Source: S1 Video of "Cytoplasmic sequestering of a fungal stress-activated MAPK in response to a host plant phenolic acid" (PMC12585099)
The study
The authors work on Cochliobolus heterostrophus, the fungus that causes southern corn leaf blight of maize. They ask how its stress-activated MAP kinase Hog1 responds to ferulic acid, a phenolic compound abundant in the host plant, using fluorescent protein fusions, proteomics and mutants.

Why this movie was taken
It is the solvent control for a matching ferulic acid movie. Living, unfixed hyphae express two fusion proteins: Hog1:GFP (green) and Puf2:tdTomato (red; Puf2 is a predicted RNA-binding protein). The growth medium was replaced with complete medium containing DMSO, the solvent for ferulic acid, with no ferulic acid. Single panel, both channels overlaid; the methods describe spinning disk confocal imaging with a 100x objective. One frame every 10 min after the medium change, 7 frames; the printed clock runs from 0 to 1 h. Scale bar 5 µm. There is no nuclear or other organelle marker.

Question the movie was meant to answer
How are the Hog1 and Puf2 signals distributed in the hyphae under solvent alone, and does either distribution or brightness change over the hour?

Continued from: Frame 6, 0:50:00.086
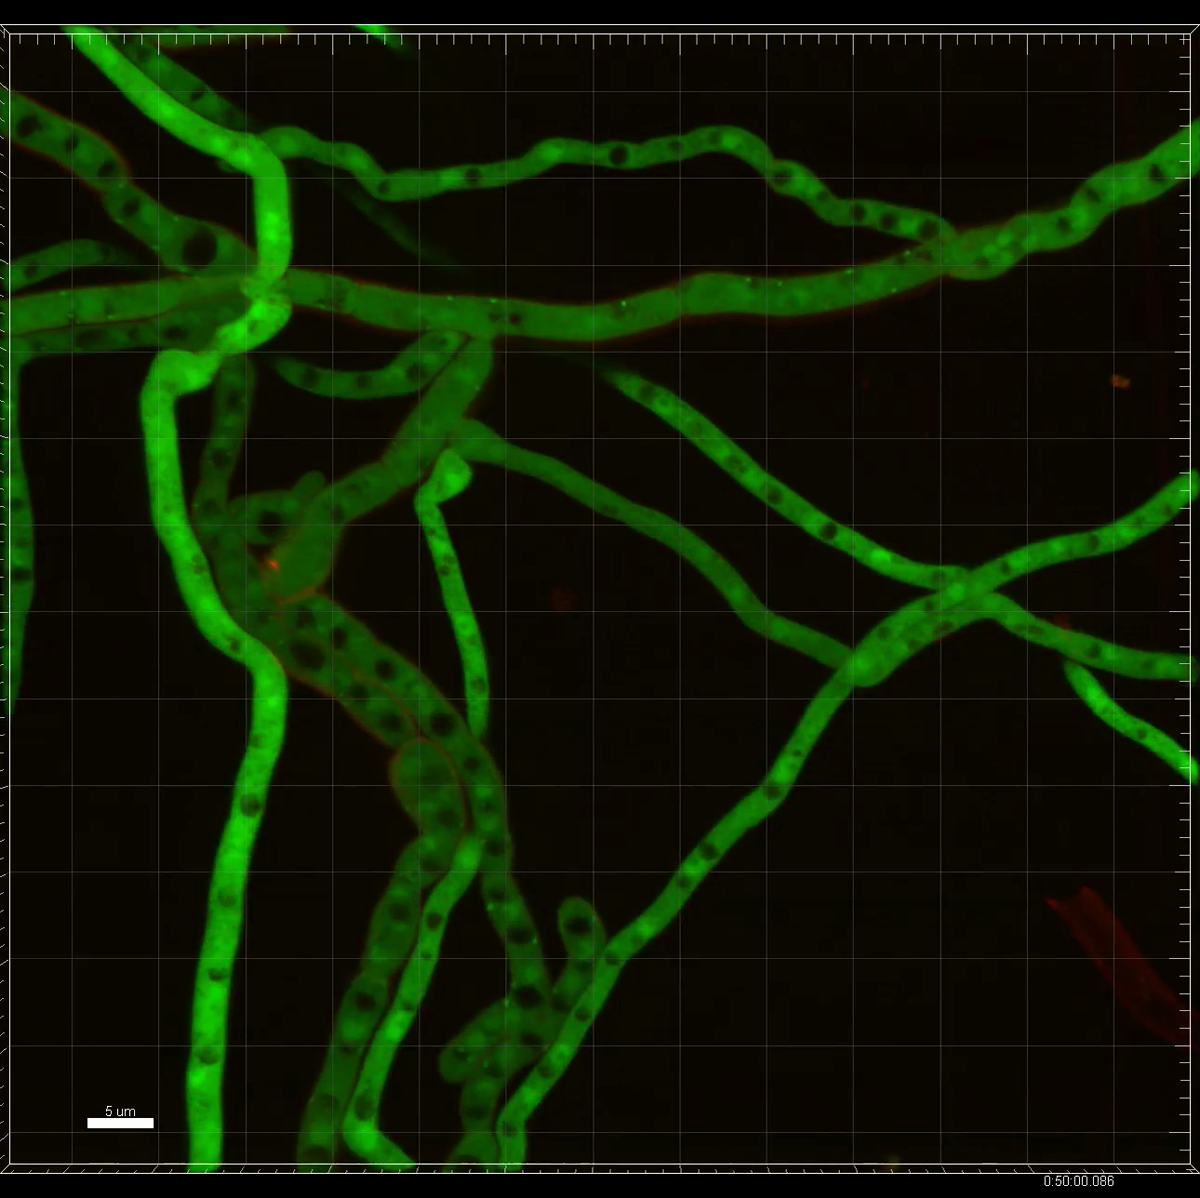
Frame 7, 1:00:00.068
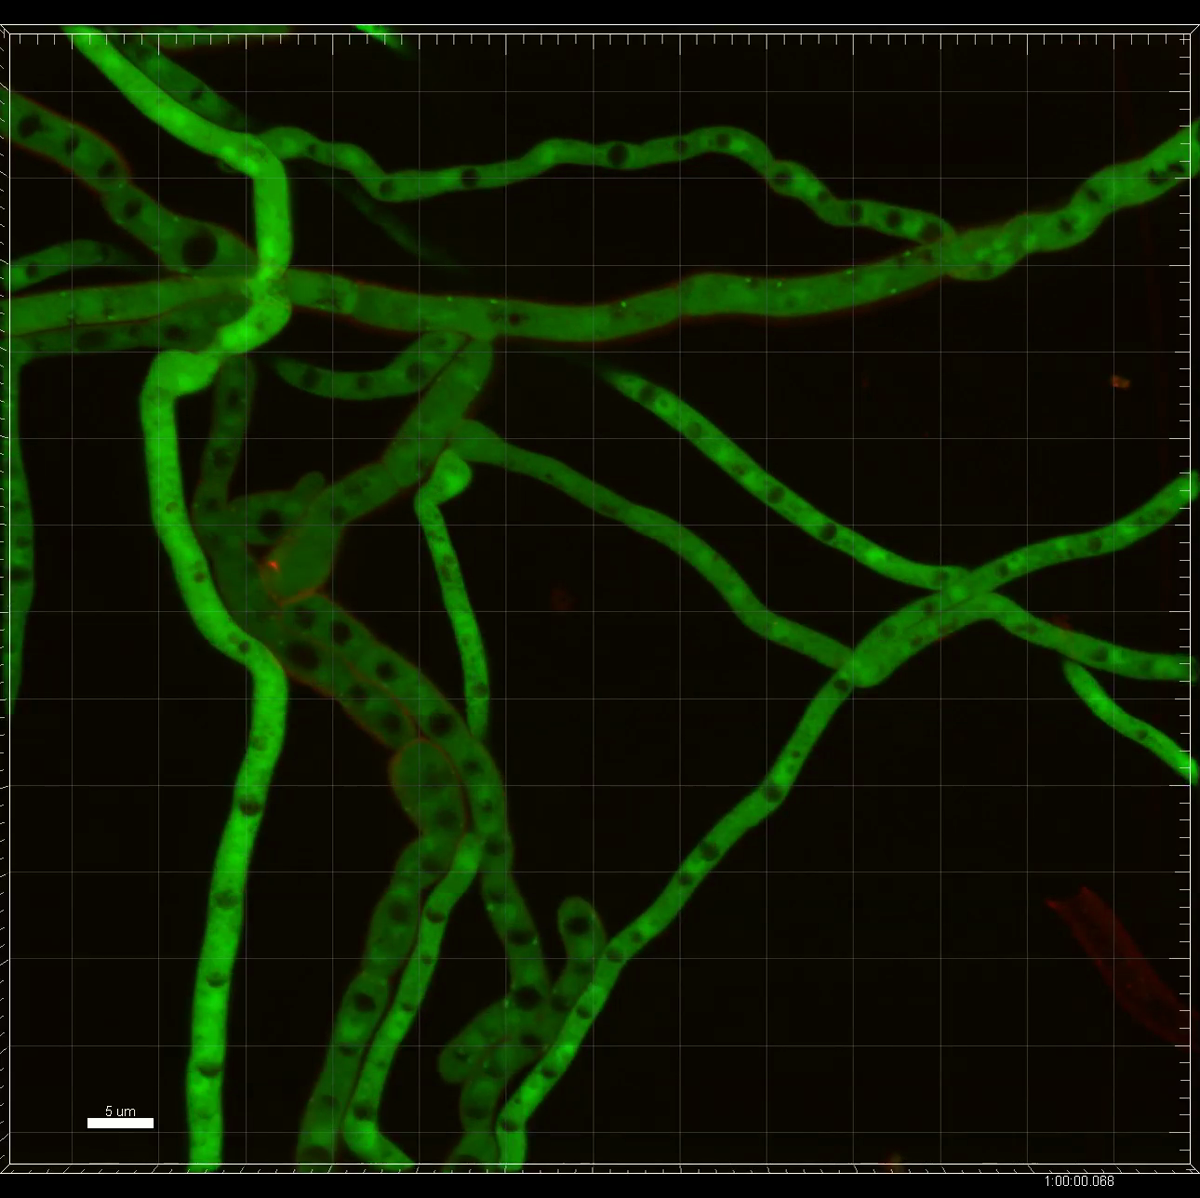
After an hour in solvent, Hog1 has not been driven into a new compartment: Hog1:GFP still fills the cytoplasm, and the spaced Hog1-rich bodies show no collective gain. The winding hypha retains its row of bodies, the body that brightened in the thin descending hypha stays bright, and some of those in the paired wide hyphae remain faint. Across the seven time points, DMSO and fresh medium therefore cause no sustained network-wide relocation. Individual bodies do gain or lose contrast, and a pulse shorter than ten minutes could have been missed.

The cell interior keeps moving. In the brightest hypha, several vacuole-like compartments are darker and slightly displaced, some with one side darker than the other, perhaps because they moved during acquisition or lie partly out of the optical section. Distinct compartments also now appear near the end of the thin descending hypha and just below the junction on the long diagonal hypha, by drift, enlargement or fusion.

Cortical Hog1 puncta persist, and the short side branch has not visibly lengthened. Puf2:tdTomato remains weak and without new granules. Signal in its channel has crept up slightly inside the strongly Hog1-labelled hyphae over the hour; slow Puf2 accumulation, autofluorescence or spill-over between channels could each produce so small a rise.

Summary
Hog1 is the terminal kinase of a fungal stress cascade. In yeast it enters nuclei during stress, but it also acts in the cytoplasm. Puf2 is predicted to bind RNA.

In these hyphae, Hog1:GFP fills the cytoplasm from 0 to 60 min and is excluded from vacuole-like compartments. Spaced oval Hog1-rich bodies, possibly nuclei, are present throughout, but their contrast changes differently in different hyphae. In the thin winding hypha they persist for the whole hour and slowly fade, from about 1.7–2.0 to 1.4–1.5 times the typical level along that hypha. In the brightest hypha most weaken in the first ten minutes. In the paired wide hyphae they become clear in the first ten minutes, are strongest at 20–40 min, and some then fade.

Vacuole-like compartments are often elongated at 0 min and become rounder, darker and more numerous as distinct bodies by 50–60 min. Their typical diameter stays near 1.1–1.2 µm, although a few enlarge. The wide hyphae keep their width, and the short side branch does not extend. Puf2:tdTomato remains weak.

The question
The movie answers largely. Under solvent, Hog1 is mainly cytoplasmic in every frame, with no network-wide relocation and no new granules. Individual bodies do change, most between 0 and 10 min, when the field also shifts by 0.4 µm and a neighbouring branch leaves focus; without a nuclear marker this cannot be called nuclear import or export. In the matching ferulic acid movie, similar bodies are already present at 0 min, but the cytoplasmic Hog1 breaks up into many granules by 20 min, which never happens here.

Mean displayed Hog1 signal in the hyphae rises about 14% by 20 min and then falls to within 4% of its start. The brightest hypha follows this rise and fall, while the diagonal hyphae stay brighter than at the start, so simple bleaching does not explain it; focus could. Puf2 signal is weak and mainly marginal, without new granules inside hyphae. It creeps up slightly inside the strongly Hog1-labelled hyphae, far less than the strong late rise in the ferulic acid movie. Wall autofluorescence or spill-over could contribute, and responses shorter than 10 min could be missed.

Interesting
1. Hog1-rich bodies change in opposite directions in neighbouring hyphae. They may be nuclei exchanging Hog1 independently after the medium change, or bodies moving through the optical section. I am confident of the contrast changes but not of their cause. Z-stacks every minute, starting before the exchange, with a nuclear marker would test this.

2. Vacuole-like compartments round up, and some enlarge: one in the winding hypha grows from about 1.3 µm at 20 min to 1.9 µm at 60 min, whereas the large one in the upper-left hypha stays near 2.7 µm over that time. This could reflect fusion, nutrient storage or adjustment to fresh medium or DMSO; DMSO is not inert in this fungus, since on plates it made growth less dense and more disordered [PMC7910936]. I am fairly confident of the rounding, since it continues after the early shift, but not of its cause. A vacuolar dye, with medium-only and no-exchange controls, would separate these.

3. Tiny puncta persist near the margins of the wide hypha while vacuoles rearrange. They could be Hog1 held at cortical sites, or autofluorescent organelles. Several also show weakly in the Puf2 channel, which fits autofluorescence or shared granules but could be colour spread in the video. Their persistence is fairly certain and their identity unknown. An untagged strain, free GFP, and markers for peroxisomes, endocytic patches and eisosomes would help, with photobleaching recovery to test Hog1 exchange.

